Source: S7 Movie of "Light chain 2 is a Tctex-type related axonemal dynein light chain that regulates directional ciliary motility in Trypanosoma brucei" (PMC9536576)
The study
The authors identify TbLC2, a Tctex-type dynein light chain, in procyclic-form T. brucei (strain 29-13). They lower its expression by doxycycline-induced RNAi, alone or together with FLAM3, and examine growth, ciliary beating and swimming. FLAM3 is a protein of the zone attaching the single cilium to the cell body; knocking it down leaves the cilium mostly detached, held at its proximal end, so that its beat is easier to see.

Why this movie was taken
It is an example of a freely swimming FLAM3-LC2 KD cell (both FLAM3 and TbLC2 knocked down), part of the description of ciliary beating and swimming in this line. Single panel, transmitted light, no fluorescent marker; the exact optics are not stated for this file. Two cells are in the first frame; the caption does not say which is meant. Recorded and played at 45 fps (about 0.022 s per frame), printed clock 0.000 to 9.812 s. Scale bar 10 µm.

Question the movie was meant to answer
How do the cilium and cell body of a double-knockdown cell move during about 10 s of free swimming?

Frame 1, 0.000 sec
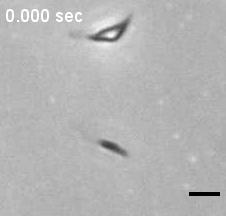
Each *Trypanosoma brucei* cell swims with a single cilium, which emerges from a pocket toward the rear of the body and is normally tethered along the body to the anterior end. Dynein motors slide the axoneme's microtubule doublets past one another to bend it. Waves usually travel from tip to base, pulling the cell forward tip first, while the attached body flexes and rotates with them. TbLC2, as a Tctex-type light chain, probably helps assemble or tune these motors. In earlier work, losing trypanosome outer-arm dynein components favoured base-to-tip beating and poor or backward swimming. Knocking down FLAM3 as well frees most of the cilium, so this movie can show what the beat looks like and how well it still moves the body.

Here the two cells differ in form. One has a slim, compact body about 11 µm long, and a very faint process of similar length leaves one end, most likely its mostly detached cilium. The other is broader and angular, about 16 µm across, with a bright centre and a blurred extension at one end, probably also a cilium. The faintness could come from defocus or from fast movement during the exposure. A single frame cannot yet show whether either cilium is beating, its wave direction, or whether either cell is swimming.

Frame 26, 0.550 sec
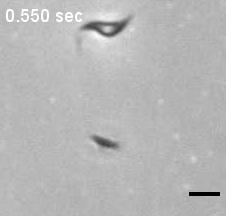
Both cilia are actively moving, but only the slim cell is travelling. Its body advances nearly 3 µm in 0.55 s (roughly 5 µm/s net) with the ciliated end leading, while nearby particles stay put, so bulk flow is unlikely. Progress is uneven: the cell gains about 2.5 µm by 0.31 s, slips back about 1 µm by 0.44 s as the cilium folds back beside the leading end, then regains that ground while the cilium is too faint to follow. Dynein-driven bending therefore persists, and the net pull probably comes from the cilium's proximal attachment. Forward progress would fit tip-to-base waves, but the wave direction is not resolved here.

The broad cell's cilium makes small swings to either side of the body axis until about 0.37 s, then swings to a steep angle within roughly 0.1 s. The ciliated end of the body moves about 4 µm the opposite way, as expected if the cilium's push on the fluid reacts on its base. The far end barely moves, so the elastic microtubule-supported body bends from an angular to a curved outline instead of advancing. That end may be stuck to the glass, or the stroke may simply be unproductive.

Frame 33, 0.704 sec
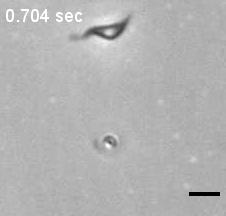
The slim cell stops progressing in the focal plane and pitches upright, so we now look along its long axis. Its roughly 10 µm profile shortens at 0.572 s and is a small ring by 0.594 s, then stays that way while its centre shifts only about 2 µm. The stiff microtubule corset could hardly round up in 45 ms, so reorientation is far likelier than a shape change. A faint process, probably its cilium, reappears in changing positions beside the body. Its beat probably exerts the turning torque, though travel along the optical axis would go unseen.

The broad cell's cilium curls inward, kinks back toward the body at 0.594 s, then swings outward, folding again at 0.660 s before extending. The ciliated end moves about 3 µm against this swing, undoing much of the earlier displacement, while the far end again barely moves. This back-and-forth gives little net transport and keeps adhesion plausible. The bends are too faint to assign a wave direction.

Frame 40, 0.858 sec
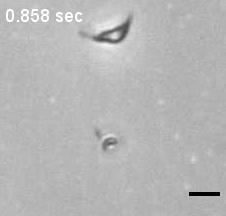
The broad cell's cilium begins another reversing stroke that again bends the body without carrying it forward. The cilium trails level and slightly down until about 0.79 s, then crosses to the other side of the body axis, mostly between 0.814 and 0.836 s. The ciliated end shifts about 3 µm, mainly back toward the far end and slightly against the swing, and the body curves again. The far end steepens but travels only about 1 µm, which fits pivoting near a held point, though tilt could also shorten the profile. This stroke repeats the one seen about 0.4 s earlier, so large swings appear slow and irregular; smaller, faster bends could be missed at 45 fps.

The slim cell stays near upright, rocking rather than swimming in the plane. Its profile lengthens obliquely at 0.726 and 0.792 s, then becomes compact again, with its centre nearly fixed. The cilium is visible beside it in changing positions, so its beat probably drives this rocking.

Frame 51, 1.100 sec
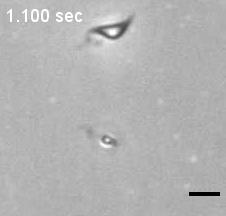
The broad cell's cilium pauses, then reverses, still without carrying the cell anywhere. From 0.858 to about 1.01 s it stays roughly level while the body hardly moves. By 1.056 s it has swung to the other side of the body axis, and the ciliated end has recoiled about 2 µm the opposite way. The far end moves less than 1 µm. The body straightens where it had curved, so the reverse stroke largely undoes the previous one, as expected for reciprocal motion when viscosity dominates. At 1.100 s the cilium looks kinked near its base, but no bend can be followed along it.

The slim cell now pitches rhythmically. Its profile lengthens to about 7-9 µm at 0.880, 0.946, 1.012 and about 1.08 s, with compact or ring-like profiles between, while its centre shifts only 1-2 µm. The tilts therefore recur about every 0.066 s, or 15 times per second. Forward, tip-to-base beating in T. brucei runs at about 15-20 Hz (PMC6737910), so each tilt probably follows one ciliary beat, although three frames per cycle cannot show wave direction or exclude a faster, aliased beat. The cilium stays on one side, changing from hooked to nearly straight, which favours tilting over spinning.

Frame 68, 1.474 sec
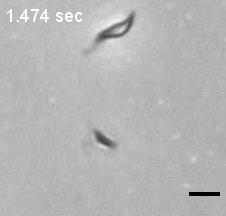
The slim cell tips back into the focal plane but does not resume swimming. Its ring-shaped end-on profile at 1.166 s becomes elongated by 1.232 s and is about 9 µm long at the end, while its centre moves only 1-2 µm. The body then rocks quickly in the plane, by 15-30° within single 22 ms steps. It is steeper at 1.276-1.298, 1.342 and 1.474 s and nearly level between, while the faint cilium hooks, straightens and finally folds to the other side. The rocking supports a beat-driven body. It is too fast and irregular for one slow ciliary cycle of about 0.2 s to explain it.

The broad cell's cilium stays folded beneath its end until about 1.23 s and is hard to see at 1.276 s. It remains folded or blurred beneath the end until about 1.45 s, then extends nearly along the body axis by 1.474 s. During this unfolding the body turns about 18°, the ciliated end shifting 3-4 µm and the far end 1-2 µm the opposite way. Such rotation about mid-body weakens firm sticking of the far end; the narrower bright centre suggests some roll or refocusing.

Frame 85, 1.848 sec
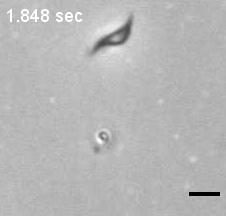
The slim cell turns while pitching rapidly. From 1.540 to 1.782 s its body rotates by a net 55-60°, bringing the ciliated end round toward the side where the cilium hooks beneath it. The turn is not smooth: the tilt jumps to and fro, and ring-shaped end-on profiles appear at 1.694, 1.760 and 1.826 s with longer profiles between. By 1.848 s the cell stands upright. Its centre shifts only about 1 µm, so the beat probably yields torque with little in-plane thrust. The 0.066 s spacing of the rings matches the earlier pitching of about 15 per second, so the same fast beat is probably still driving the body.

The broad cell's cilium folds near its tip at 1.540 s, then forms a bend that moves away from the base. A sharp kink lies 2-3 µm from the base at 1.694 s, slightly farther out at 1.716 s and about 4 µm out at 1.738 s, and the visible cilium is straight for 8-9 µm by 1.782 s. Consecutive frames therefore support base-to-tip propagation for this stroke, as expected if outer-arm dyneins are impaired, although one faint stroke does not establish a habit. The body steepens, flattens and bends again, with its far end nearly fixed, so the cell still does not advance.

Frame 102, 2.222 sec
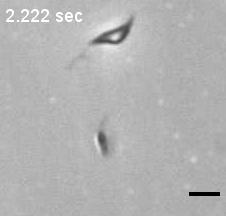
The broad cell's cilium now beats with smaller, faster bend reversals while the body stays nearly still. After the ciliated end recoils about 2-3 µm by 1.914 s, the cilium unfolds from a short bundle to almost straight by 2.024 s. It curves one way at 2.090 s, the opposite way at 2.156 s and back by 2.222 s, when the body flattens slightly. Dynein activity is evidently alternating between sides of the axoneme; the roughly 0.13 s return could be one beat (7-8 Hz), but one cycle cannot establish a frequency, and wave direction is uncertain. These bends largely spare the base, so they probably turn the body less than the earlier large swings, and they still do not move it forward.

The slim cell stays end-on until about 1.94 s, then tips smoothly back into the focal plane. Its profile lengthens steadily from about 6 µm at 1.980 s to nearly 10 µm by 2.156 s, without the rapid pitching seen before. By 2.222 s its cilium projects from the end nearer the broad cell, having earlier lain beside the body. Its centre moves only about 2 µm, so this is again reorientation, probably cilium-driven, rather than sustained swimming.

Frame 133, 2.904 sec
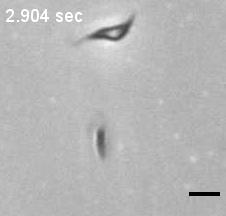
The slim cell's cilium keeps rocking the body without moving it on. Its profile foreshortens once more at 2.332 s and is back in the focal plane by 2.442 s. It then tilts slowly one way at 2.442 and 2.684 s and the other at about 2.59 s, while its centre shifts by about 1 µm. The cilium stays at the end facing the broad cell and is nearly straight at 2.684 s. From 2.750 s it arches over to one side; the body leans 10-15° the opposite way by 2.838-2.860 s, then springs back about 25° within a single 22 ms step. Dynein is clearly still bending the cilium, but the strokes largely cancel. This rocking takes about 0.25 s per cycle, much slower than the earlier pitching, so the beat has probably changed form.

The broad cell goes back to larger strokes. By 2.442 s its cilium has crossed the body axis and curled back beside its base, and the ciliated end recoils about 2 µm the opposite way. The cilium then stays on that side, mostly short and hooked but briefly level, until about 2.86 s before crossing back by 2.904 s, as the ciliated end returns and overshoots. The far end moves less than 1 µm, again giving torque and flexing rather than swimming.

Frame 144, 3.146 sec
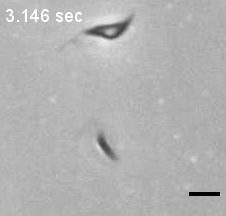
The slim cell's cilium turns the body sharply, and this time the turn is partly kept. With the cilium held out to one side, the body stays nearly unrotated to 2.948 s. The cilium then straightens from roughly perpendicular at 2.970 s to almost in line with the body, and the body swings the opposite way by about 40° by 2.992 s and 55° by 3.014 s, around a point near mid-body. Here the counter-rotation is seen directly, so the straightening cilium supplied the torque. Bending again at 3.058 s accompanies a recoil of about 30°, of which roughly 15° is regained. The centre moves only 2-3 µm overall, mostly during the fast turn and toward the far end rather than cilium-first, so the beat still yields more torque than propulsion.

The broad cell's cilium returns to faster bending: extended at 2.948 s, it curves one way at 3.036 s and the opposite way at 3.058 s, then straightens by 3.102 s. The ciliated end rises, drops and rises again by 1-2 µm while the far end barely moves. The similar postures at 2.948 and 3.146 s could mark one 0.2 s cycle, slower than the possible 0.13 s beat earlier. Wave direction remains unresolved.

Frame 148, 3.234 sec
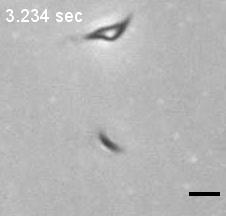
The slim cell's cilium reverses the body's rocking and then flicks it round very quickly. The body barely turns until 3.168 s, steepens by about 12° by 3.190 s and holds there at 3.212 s. It then swings back about 30° within a single 22 ms step. The far end sweeps about 4 µm while the ciliated end shifts about 2 µm the opposite way, so this is mainly torque; the centre moves only about 2 µm. The body also looks more bowed, which could be elastic flexing of the microtubule corset or a tilt. A fast dynein-driven bend probably supplies this kick, but the cilium fades from view beforehand, so the stroke itself is unseen.

The broad cell's cilium keeps its oblique, extended course to 3.168 s, curves at its tip by 3.190 s, and lies nearly level near its base from 3.212 s. The ciliated end recoils about 2 µm against this swing and the far end hardly moves, so this cell still does not advance. Wave direction remains unresolved.

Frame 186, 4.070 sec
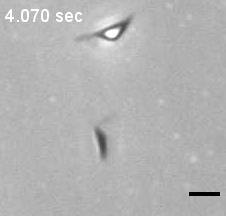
The slim cell's free cilium again drives a large turn, and here its wave direction can be seen. The body first rocks by 20-35°, lying nearly level at about 3.5 s and again at 3.696 s as the cilium swings toward the broad cell's side. It then snaps round by nearly 50° within two frames, to 3.740 s, and keeps turning the same way, by about 95° in all, until 3.960 s. During this turn a sharp bend travels out along the cilium: about 4 µm from the base at 3.762 s, 6 µm at 3.806 s, a hook still farther out at 3.894 s, close to the tip at 3.916 s, and gone by 3.938 s, when the cilium is straight for about 10 µm. That is base-to-tip propagation, the reversed beat favoured when outer-arm dyneins are lost. When the cilium next crosses the body axis by 4.070 s, the body recoils only about 18°, so the strokes are unequal in effect. The centre shifts about 3 µm, mostly sideways, so torque still exceeds propulsion.

The broad cell's cilium alternates between extended and short or folded, rocking the ciliated end by 2-3 µm while the far end stays put. The body shortens and its centre brightens at 3.652 and 4.070 s, which suggests recurring roll or tilt rather than a change in cell shape.

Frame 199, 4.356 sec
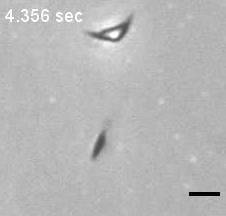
The slim cell's free cilium delivers another sudden turn, much like the one near 3 s. The cilium is bent to one side at 4.114 s, then becomes hooked and faint. Meanwhile the body straightens up by only about 10° and is bowed at 4.158 s. Between 4.224 and 4.268 s the body swings about 40° around its middle, and the cilium is now nearly in line with it. It recoils less than 10° by 4.356 s. The centre stays nearly still, so release of a ciliary bend probably supplies torque but little thrust. The bend lies near the base at 4.070 s and about 3 µm out at 4.114 s, a weak hint of base-to-tip travel, then is lost.

The broad cell's cilium folds to a stub by 4.268 s and extends across the body axis by 4.312 s, as the mid-body shifts about 2 µm toward the nearly fixed far end. By 4.356 s the bright centre narrows and the ciliated end lengthens, consistent with roll or tilt. It still does not advance.

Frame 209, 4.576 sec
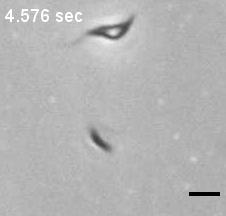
The slim cell's free cilium makes a slow, continuous bend that turns the body about 60°, undoing the sudden turn before 4.356 s and going beyond it. The body pivots little until 4.422 s, then swings steadily to 4.576 s. Meanwhile the faint cilium, at first oblique ahead of the body, sweeps the opposite way until it lies level by 4.532 s and partly folded beside the body by 4.576 s. As it does so, a kink moves outward: the level part before it is about 4-5 µm long at 4.488 s and 8 µm at 4.510 s, and it reaches nearly to the tip by 4.532 s. This stroke again looks base-to-tip. The counter-rotation is what a nearly force- and torque-free swimmer should show when dyneins bend the cilium at its base. The body bows toward the cilium's side, so the load probably flexes the microtubule corset. Its centre shifts only about 2 µm, so the bend still reorients more than it propels.

The broad cell's cilium projects away from the slim cell at 4.422 s, looks short or hooked through 4.532 s, then crosses the body axis and extends by 4.576 s. The ciliated end recoils about 2 µm while the far end stays nearly fixed. The lengthened end at 4.356 s probably included the ciliary base, weakening the roll explanation. The broad cell's wave direction remains unresolved.

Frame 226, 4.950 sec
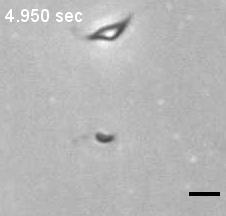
The slim cell's free cilium produces another hold-then-flick turn, this time with pitching. The cilium crosses to the other side of the leading end by 4.620 s and stays folded or hooked there until 4.774 s, while the body keeps a steep tilt, rotating by only 15-20° by 4.818 s. The cilium then becomes very faint, and the body swings back nearly 50° to almost level between 4.840 and 4.884 s. From 4.884 s the cilium is seen again, roughly in line with the body. A folded cilium before the turn and an extended one after it support release of a bend as the kick, although the release itself is too faint to see. The profile shortens from about 9.5 to 6-7 µm and bows, as expected if one end tips out of the focal plane; the corset is unlikely to contract this way. The centre shifts only 1-2 µm.

The broad cell's cilium arches toward the slim cell by 4.708 s, then lies level at 4.752 s with a dark tip, probably a tight or end-on bend. It levels again, folds short, and curls to the opposite side by 4.950 s. The ciliated end drops at 4.752 s, recovers, and drops again by 4.950 s, by up to 2 µm each time. This fits the possible 0.2 s cycle without establishing it. The far end moves about 1 µm or less, so the cell still makes no progress.

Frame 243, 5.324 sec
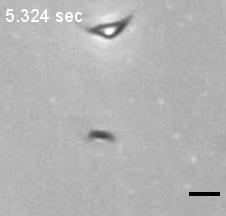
The slim cell's body comes back into the focal plane, then rocks fast with only slight progress. Its profile flickers between 6.6 and 10 µm until about 5.04 s and then stays mostly 8.5-10 µm, which supports the earlier reading that its shortening was pitch rather than contraction. It stays near level to about 5.17 s. Then it flips to and fro by 20-30°, leaning one way at 5.192-5.214 and 5.280 s and the other at 5.236 and 5.302 s, with a matching reversal of its bow. The flips recur about every 0.066 s, like the earlier pitching, so a fast beat of about 15 Hz has probably resumed. The bow is expected if ciliary load flexes the corset alternately, though roll could mimic it. The centre shifts only 1-2 µm toward the ciliated end. The cilium is too faint to link a stroke to each flip.

The broad cell's cilium stays on the side away from the slim cell, hooked at 5.082 s and straighter and oblique at 5.148 s. The ciliated end retracts slightly, then rises by 5.192 s as the cilium flattens. This weak dip falls 0.2 s after the last, but the end then holds still, so a steady rhythm is not supported. The far end remains nearly fixed.

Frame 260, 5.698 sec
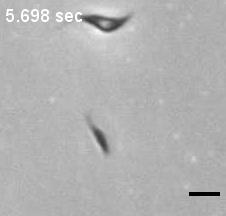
The slim cell's free cilium rocks the body and then flicks it sharply round, twice, in another torque-dominated episode. After more fast rocking of 20-30°, the cilium rises almost perpendicular to the level body at 5.478 s. The body then swings about 65° within 44 ms, to 5.522 s, as the cilium comes nearly into line with it. About half of this turn is lost by 5.566 s, when the cilium again stands at an angle to the body. A second swing of about 30° by 5.610 s restores the steep tilt, and the cilium again lies extended almost in line. Straightening of a bent cilium thus accompanies both kicks. The new orientation is held to 5.698 s, while the centre shifts only about 1-2 µm.

The broad cell flexes slowly in one direction instead of rocking. Its ciliated end rises steadily by about 4 µm, away from the slim cell, while the far end moves less than 1 µm, bending the body into a crescent. A sustained ciliary push toward the slim cell would produce this, but the clock obscures much of the cilium. The bright centre dims, so some roll or refocusing is likely too.

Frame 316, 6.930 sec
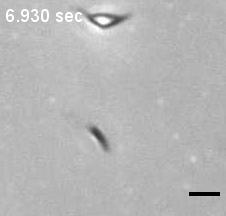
The slim cell's free cilium keeps turning the body back and forth with no net progress: after 1.23 s the cell centre is within about 1 µm of where it began, and orientation differs by only about 10°. The body bows, foreshortens to 6-7 µm and steepens to upright by 6.116 s, then flips between upright and oblique, including a swing of nearly 50° within one 22 ms step at 6.182-6.204 s. Repeated foreshortening to about 6.3 s shows that pitching accompanies these flips. From about 6.16 s the cilium stays extended out to one side, and the body settles at a flatter tilt by 6.4 s with smaller, fast rocking. A last flick comes at 6.820-6.864 s: the cilium, pointing toward the broad cell's side, swings nearer the body's line, and the body counter-rotates about 40°. Ciliary torque again turns the body more than it moves it.

The broad cell largely holds its crescent until 6.116 s, then relaxes to an angular outline as its cilium appears on the side away from the slim cell. The sustained push has probably ended, letting the elastic corset unbend. Its centre brightens, dims and brightens again, suggesting roll or tilt; the far end moves only about 1 µm. Its wave direction cannot be made out beside the clock.

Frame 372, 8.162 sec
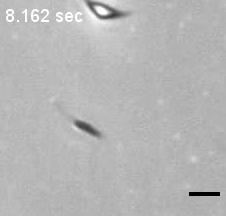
The slim cell's free cilium now produces modest net propulsion as well as rocking. The body advances nearly 5 µm in 1.23 s (roughly 4 µm/s) with the ciliated end leading, while nearby particles stay put. Underneath this steady drift the body rocks fast, by 20-30° between successive frames from about 7.48 to 7.92 s, with flat tilts recurring about every 0.066 s; by 8.0-8.16 s the rocking is only a few degrees and the cilium lies almost in line. The rocking rate, about 15-17 per second, lies in the range reported for forward, tip-to-base beating in T. brucei (15-20 Hz, PMC6737910) and well above the 3-5 Hz reported there for reversed beating in procyclic cells. Together with cilium-first travel, this makes tip-to-base waves the likely source of the pull, and shows that residual dynein activity can still generate thrust. Three frames per cycle cannot show the waves themselves.

The broad cell pivots instead of travelling. Its ciliated end rises about 4-5 µm away from the slim cell, slowly and then faster after 7.964 s, while the far end shifts only about 1 µm. That again favours loose tethering there. Its cilium extends toward the field edge, so the stroke driving this turn cannot be followed.

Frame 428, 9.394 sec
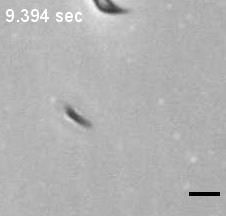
The slim cell keeps swimming, so its free cilium now generates fairly sustained thrust. The body advances another 4-5 µm (almost 4 µm/s), mostly ciliated end first, making roughly 9 µm over about 2.5 s while nearby particles stay put. Rocking is slight at first, then strengthens to 10-25° between about 8.7 and 9.1 s, with flat tilts at 8.756, 8.800, 8.866, 8.932, 8.998 and 9.064 s. The spacing of about 0.066 s is the most regular in the movie and points to a beat of about 15 Hz, again the rate expected of forward, tip-to-base beating. The forward steps are not undone by this rocking. The body steepens as the cilium re-extends toward the broad cell's side, then swings back about 30° between 9.328 and 9.394 s as the cilium fades. The bow of the body also reverses, probably because ciliary load flexes the corset. Cilium shapes differ from frame to frame, so single waves still cannot be followed along it.

The broad cell keeps pivoting, its ciliated end leaving the field while the far end shifts only about 1 µm. Its centre dims, suggesting some roll or tilt.

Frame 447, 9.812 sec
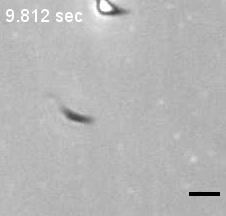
The slim cell's run stops at about 9.4 s, and its free cilium is again rocking the body rather than pulling it along. The body steepens by about 8° to 9.526 s, then flips by 15-25° at irregular intervals: flatter at 9.614 s, steeper at 9.636 s, flatter at 9.702 s, steeper at 9.746 s and flatter again by the end. Its centre slips back about 2 µm by 9.680 s and recovers in the last steps, so net travel is near zero. The cilium shows faintly out to one side at 9.482-9.526 s, is then mostly lost, and at 9.812 s extends steeply from the leading end of a bowed body. Dynein-driven bending therefore continues, but wave direction remains unresolved. Propulsion in this cell looks intermittent: short cilium-first runs between longer spells of turning and pitching.

The broad cell's far end stays fixed, which still fits tethering. Its centre brightens abruptly between 9.526 and 9.592 s and stays bright, probably through roll or refocusing. With its ciliated end outside the field, the cause cannot be seen.

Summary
Each cell swims by dynein sliding axonemal doublets to bend its cilium. With FLAM3 depleted, the cilium is mostly free, so its force should reach the body mainly through its base. TbLC2 probably tunes these motors, yet both cilia kept bending throughout. The slim cell advanced nearly 3 µm ciliated end first by 0.550 s, then pitched upright near 0.59 s and rocked about 15 times per second at 0.7-1.1 s and near 1.7-1.8 s. Until about 7 s it mostly turned, with slower large swings from about 2.2 s and flicks near 2.98, 3.23, 3.72, 4.25, 4.87, 5.50 and 6.19 s. Its body often rotated against the cilium's swing, as expected when viscosity dominates and almost no external torque acts. From about 7 to 9.4 s it ran roughly 9 µm at almost 4 µm/s, again rocking at about 15 Hz, then stalled. The broad cell's cilium alternated large swings with smaller, faster bends, flexing the body while its far end drifted only about 2-4 µm. It held a crescent from 5.7 to 6.1 s, and after 7 s it pivoted until its ciliated end left the field.

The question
The movie answers this partly. The cilium still bends but moves the body inefficiently. The slim cell ends about 15 µm from its start after 9.8 s (net about 1.5 µm/s), and its travel is ciliated end first (0.000-0.550 and 6.930-9.394 s). Most other strokes turn the body, as at 4.422-4.576 s. A bend visibly travels base-to-tip at 3.762-3.938 s, and probably at 4.488-4.532 s and in the broad cell at 1.694-1.760 s, so reversed beating occurs during turning. During the run, waves are not resolved, but rocking at about 15 Hz and cilium-first travel fit forward beating (15-20 Hz in T. brucei; reversed beating 3-5 Hz in procyclic cells; PMC6737910). The cell therefore probably alternates between the two modes. The broad cell flexes and pivots without swimming, so it is a poor example of free swimming. Without control or FLAM3-only cells, the defect cannot be assigned to TbLC2.

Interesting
1. The slim cell repeatedly holds its orientation, then flicks 30-65° within 22-66 ms. At 2.97-3.01 and 5.48-5.52 s the cilium straightens from across the body to in line with it during the flick, so release of a ciliary bend probably supplies the torque; at other flicks the cilium is unseen. Why bends stall first is a guess, perhaps poorly coordinated dyneins. High-speed imaging with a labelled axoneme, in FLAM3-only and double-knockdown cells, would test it.

2. The broad cell pivots about its far end, which suggests adhesion. I am moderately confident, although that end moved 1-2 µm at times and drifted slowly toward the end, so any tether is loose. Gentle flow, non-stick coating or imaging of surface contact would distinguish tethering from unproductive beating.

3. The slim cell runs cilium-first only intermittently, and the run shares its fast rocking with the early pitching, when any travel may have been along the optical axis. Switching between fast tip-to-base and slow base-to-tip beating would explain this; the reversed strokes are seen, but the forward waves are inferred from rate alone, and 45 frames per second could alias a faster beat. Three-dimensional tracking with waveform tracing at 200 frames per second or more would test whether runs coincide with tip-to-base waves.

